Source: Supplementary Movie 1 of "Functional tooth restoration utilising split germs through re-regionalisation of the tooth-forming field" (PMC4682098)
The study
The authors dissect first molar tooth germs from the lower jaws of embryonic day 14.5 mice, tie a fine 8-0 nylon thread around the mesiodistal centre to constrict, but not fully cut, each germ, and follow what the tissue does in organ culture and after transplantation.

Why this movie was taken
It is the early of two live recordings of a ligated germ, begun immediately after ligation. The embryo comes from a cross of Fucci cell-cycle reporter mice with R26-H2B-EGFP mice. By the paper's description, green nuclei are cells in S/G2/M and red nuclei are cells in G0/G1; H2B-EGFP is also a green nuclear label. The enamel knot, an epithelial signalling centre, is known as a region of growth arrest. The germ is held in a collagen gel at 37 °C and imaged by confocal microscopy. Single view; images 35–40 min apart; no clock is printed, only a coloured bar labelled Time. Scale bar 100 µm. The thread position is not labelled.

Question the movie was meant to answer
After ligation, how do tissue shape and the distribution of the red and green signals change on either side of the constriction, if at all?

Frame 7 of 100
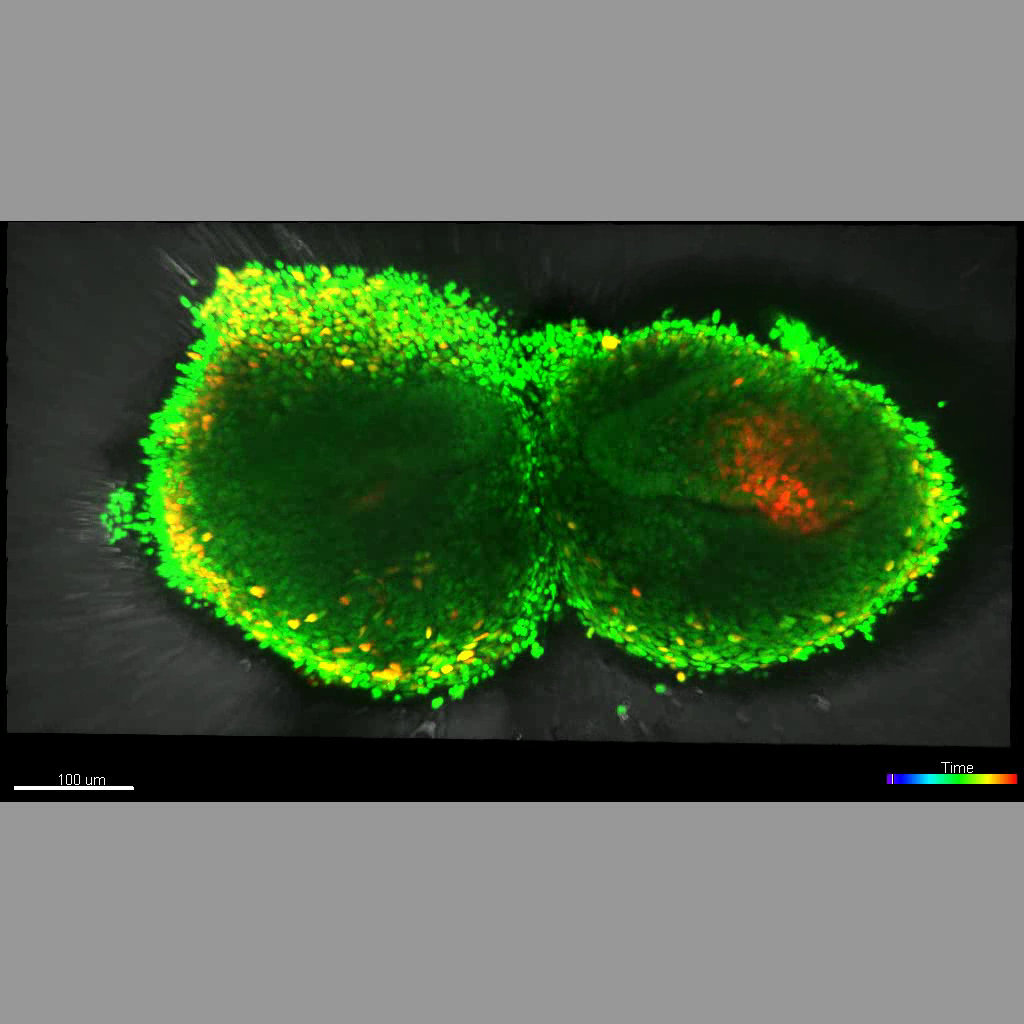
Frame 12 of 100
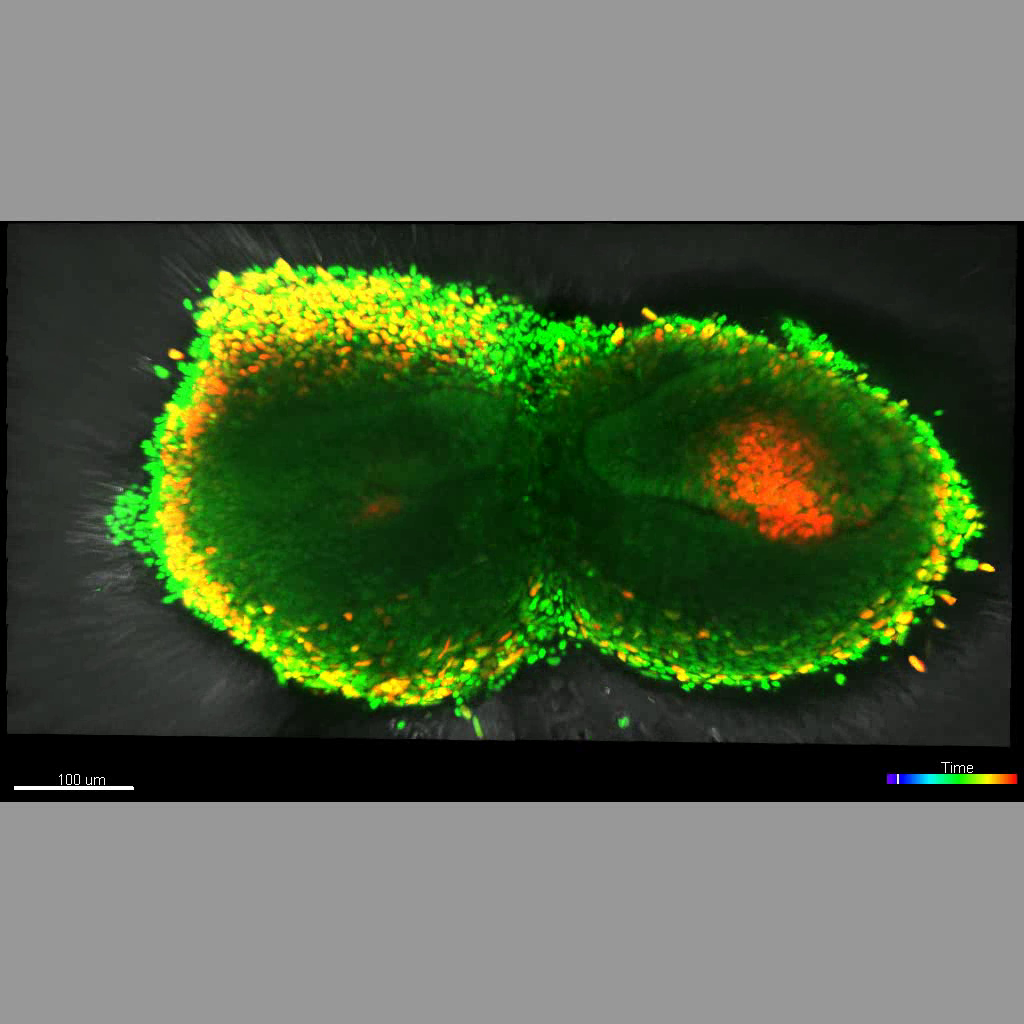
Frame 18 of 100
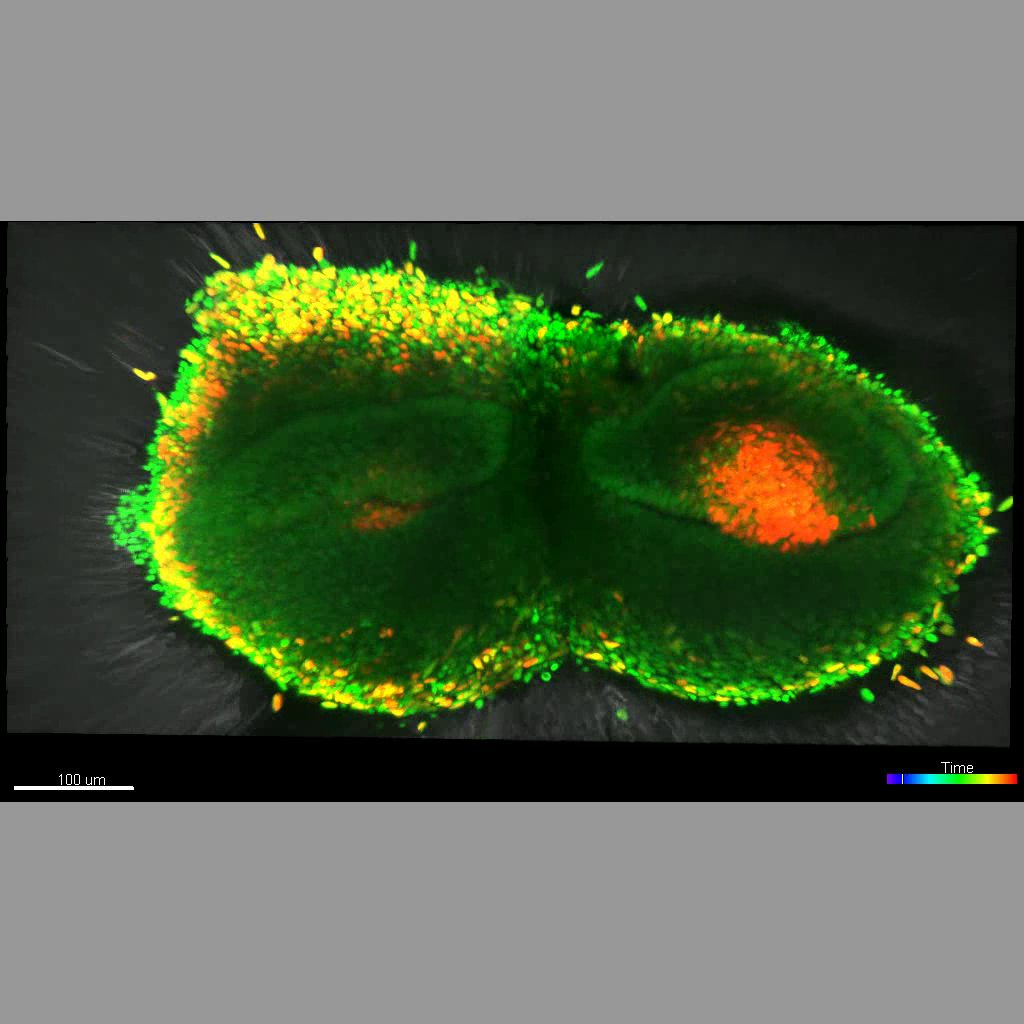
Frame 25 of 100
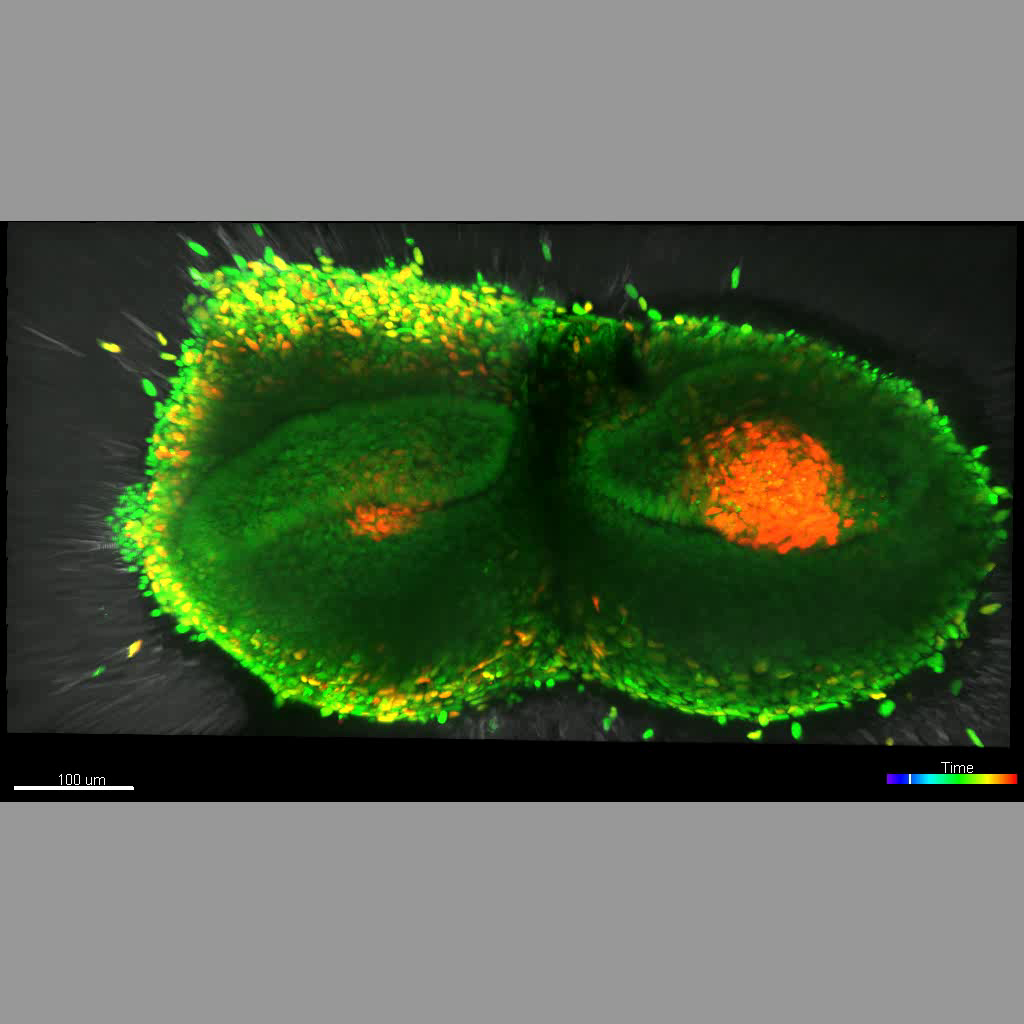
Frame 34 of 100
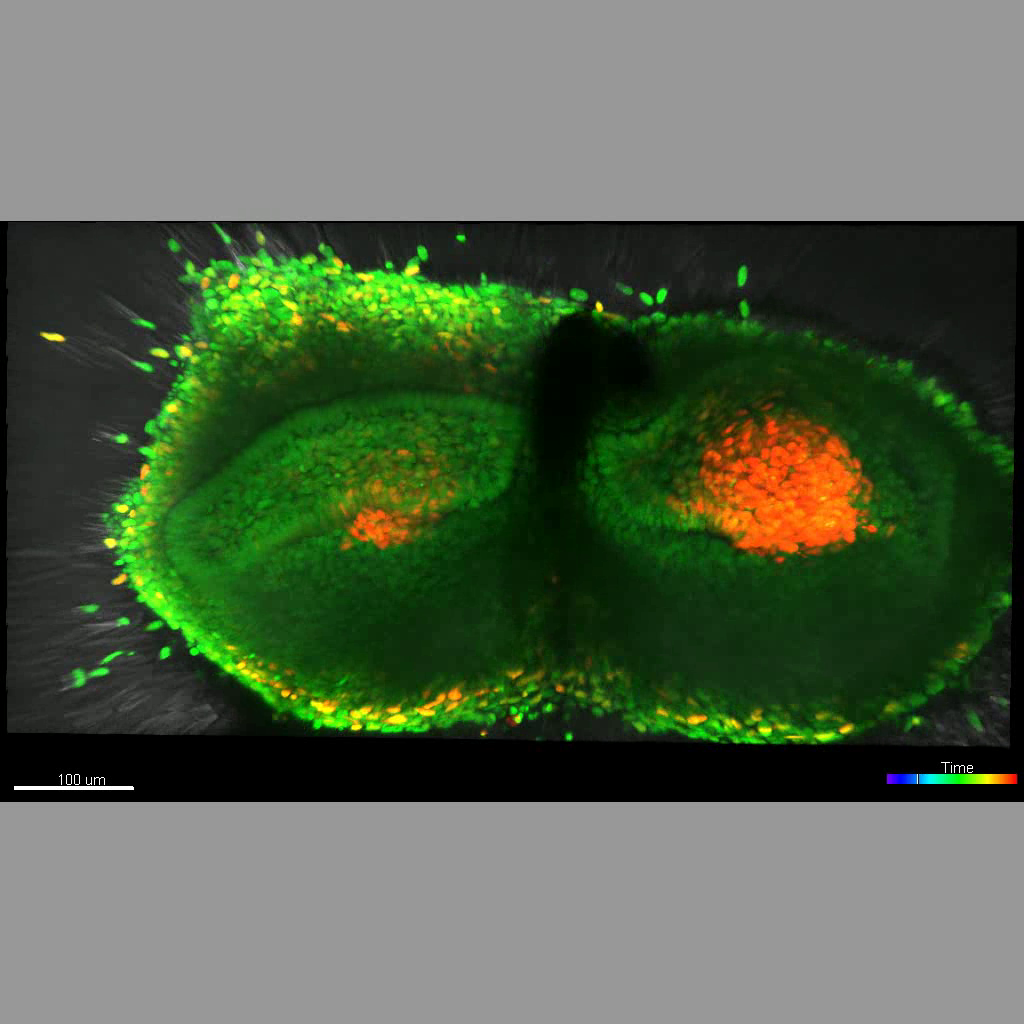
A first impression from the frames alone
A second G0/G1 group emerges in the larger lobe, away from the ligature, with reporter-poor epithelium between the two groups. Seen: a faint central smudge in the larger lobe (frames 6-9) becomes a distinct group by frames 17-18 and widens in place by frame 44. By the scale bar, the two groups are roughly 300 µm apart at frame 18, and each is well over 100 µm from the waist. The facing epithelial ends between them carry almost no G0/G1 reporter. Inference: a single knot cut through its middle should leave fragments next to the thread, so this spacing argues against simple bisection. The larger lobe's group could be induced anew. It could also be a pre-existing second centre: established work describes a vestigial premolar-type signalling centre in front of the mouse first molar that is normally absorbed into the molar, and ligation might release it. Fragment displacement by tissue squeezed aside by the thread remains possible.

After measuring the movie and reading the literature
Each half of a tied tooth germ brightens
In one tied mouse tooth germ each half shows its own cluster of resting cells; the weaker cluster is already faintly present in the first image and its apparent late emergence may be largely tissue clearing from view, while the original authors already report a signalling centre in each half.

The tests that would settle origin cannot be run here: there is no time-zero stack, Shh or lineage label, orientation or control, and only one germ was filmed from the start. One test I could run came out against the idea of a cluster rising during the movie.

In this germ each lobe has its own cluster of G0/G1-labelled cells. The first reader saw the larger lobe's cluster emerge from about frame 7, far from the thread, and argued against one knot cut in two. The cluster is real and widens in place, its centre about 325 µm from the other at frame 18. But it is already there in frame 1: its position exceeds all 74 comparison positions in 12 of 12 early frames. Its near edge is about 120 µm from thread centre at frame 18 and about 80 µm at frame 44. The gap is partly thread shadow, dark in both colours, and by frames 39-44 single red cells lie beside the thread.

The delay is confounded. The larger lobe's epithelium is hidden until about frame 12. Raw red contrast rises about 14-fold over frames 7-25, yet from frame 9 to 40 red and green detail in the spot grow almost in step, ratio 2.6-3.7 with no steady trend. The right cluster, visible throughout, does show a rising ratio, 1.1 to 5.3 over frames 1-9. So growth of red is shown on the right; on the left it is not separable from unveiling. Peripheral red also rises and falls in these frames. Green is most likely constitutive H2B-EGFP, since strain #596 is the G1 reporter.

The best explanation is that both sides carry or are patterning signalling-centre activity when tied, and each completes its own knot. The authors report prospective knots immediately in each half, with arrowheads on both in Figure 2a, and their displayed sections of split germs show Shh in both halves at day 1 with weaker Fgf4 in the larger half. The nearest paper opened cut the germ at 14.3 dpc and obtained one centre per part, a day apart, in 27 repeats; another dates fusion of the premolar-type and molar centres to E14.5-14.7.

Bisection is disfavoured by spacing but not excluded: a natural germ has one long Shh stripe, red is not Shh, and tissue could have moved at tightening. De novo induction is not shown. Release of a premolar-type centre is untested. Movie 2 has one cluster per lobe later on. The finding is essentially in the source paper; only spacing and unequal brightness go unremarked in the passages read.

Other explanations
1. Optical unveiling. As the explanation of the TIMING it is about 60% likely and compatible with the best explanation. For: hidden left epithelium until about f12, rising green texture, near-flat red/green texture ratio from f9 to f40. Against: over f7-25 raw red contrast rises about 14-fold while mean green rises 1.5-fold and surrounding green texture 2.3-fold, but early green includes surface haze, so a true rise is not shown.
2. Bisection of one long knot, or displacement by the tightened thread before frame 1: about 20%. For: natural germs show one long Shh stripe at day 1; stray red cells beside the thread at f39-44; group edges are only about 80-100 µm from thread centre at f44. Against: two compact groups 180-256 µm apart edge to edge with red-poor nuclei at the inner ends. Not excluded, because red is not Shh and may lag arrest.
3. Wholly new induction in tissue without a previous centre: about 5%. Against: signal present at frame 1. A start just before or around tying is not excluded.
4. Reporter accumulation, display gain or a general culture response shaping the brightness curve: contributor likely, share unknown. For: peripheral red changes in the same frames. Against as sole cause: peripheral red falls after f18, the groups do not.

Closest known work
NEAREST: PMC6382175 (opened). M1 germs cut at 14.3 dpc into anterior (R2) and posterior (early M1 plus tail) parts; a Shh-EGFP centre appears in the anterior part next day and in the posterior part after 2 days, 27 repeats. Same: a separated molar field gives one centre per part. Differs: complete cut, slightly earlier, Shh reporter, parts cultured apart. Left as new here: only position and brightness over time of G0/G1 red in one tied, still-joined germ.
PMC4425875 (opened): R2 and early M1 Shh domains coexist and fuse at E14.5-14.7; lineage label keeps them apart in Spry4 mutants. No ligation.
PMC8126415 (opened): Fucci G1/G0 foci match Shh; the primary knot forms as an independent group. E11.5-13.5, no split.
PMC13488407 (opened): identifies #596 as Fucci-G1.
PMC4682098: source paper (opened).

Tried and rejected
Automatic segmentation of the left group in frames 1-11 locked onto peripheral red cells and gave false distances of 200-450 µm; replaced by a fixed disc with a spatial null. First null windows were contaminated in frames 1-3; repeated on a cleaner grid. My first draft took the 14-fold red rise as sign of a real increase; the red/green texture ratio came out near-flat after frame 9, so that claim is withdrawn. One near-duplicate frame pair, 98-99, lies outside the interval. Three searches found no mechanical ligation of tooth germs besides the source; that is a limit of the search, not proof of absence.

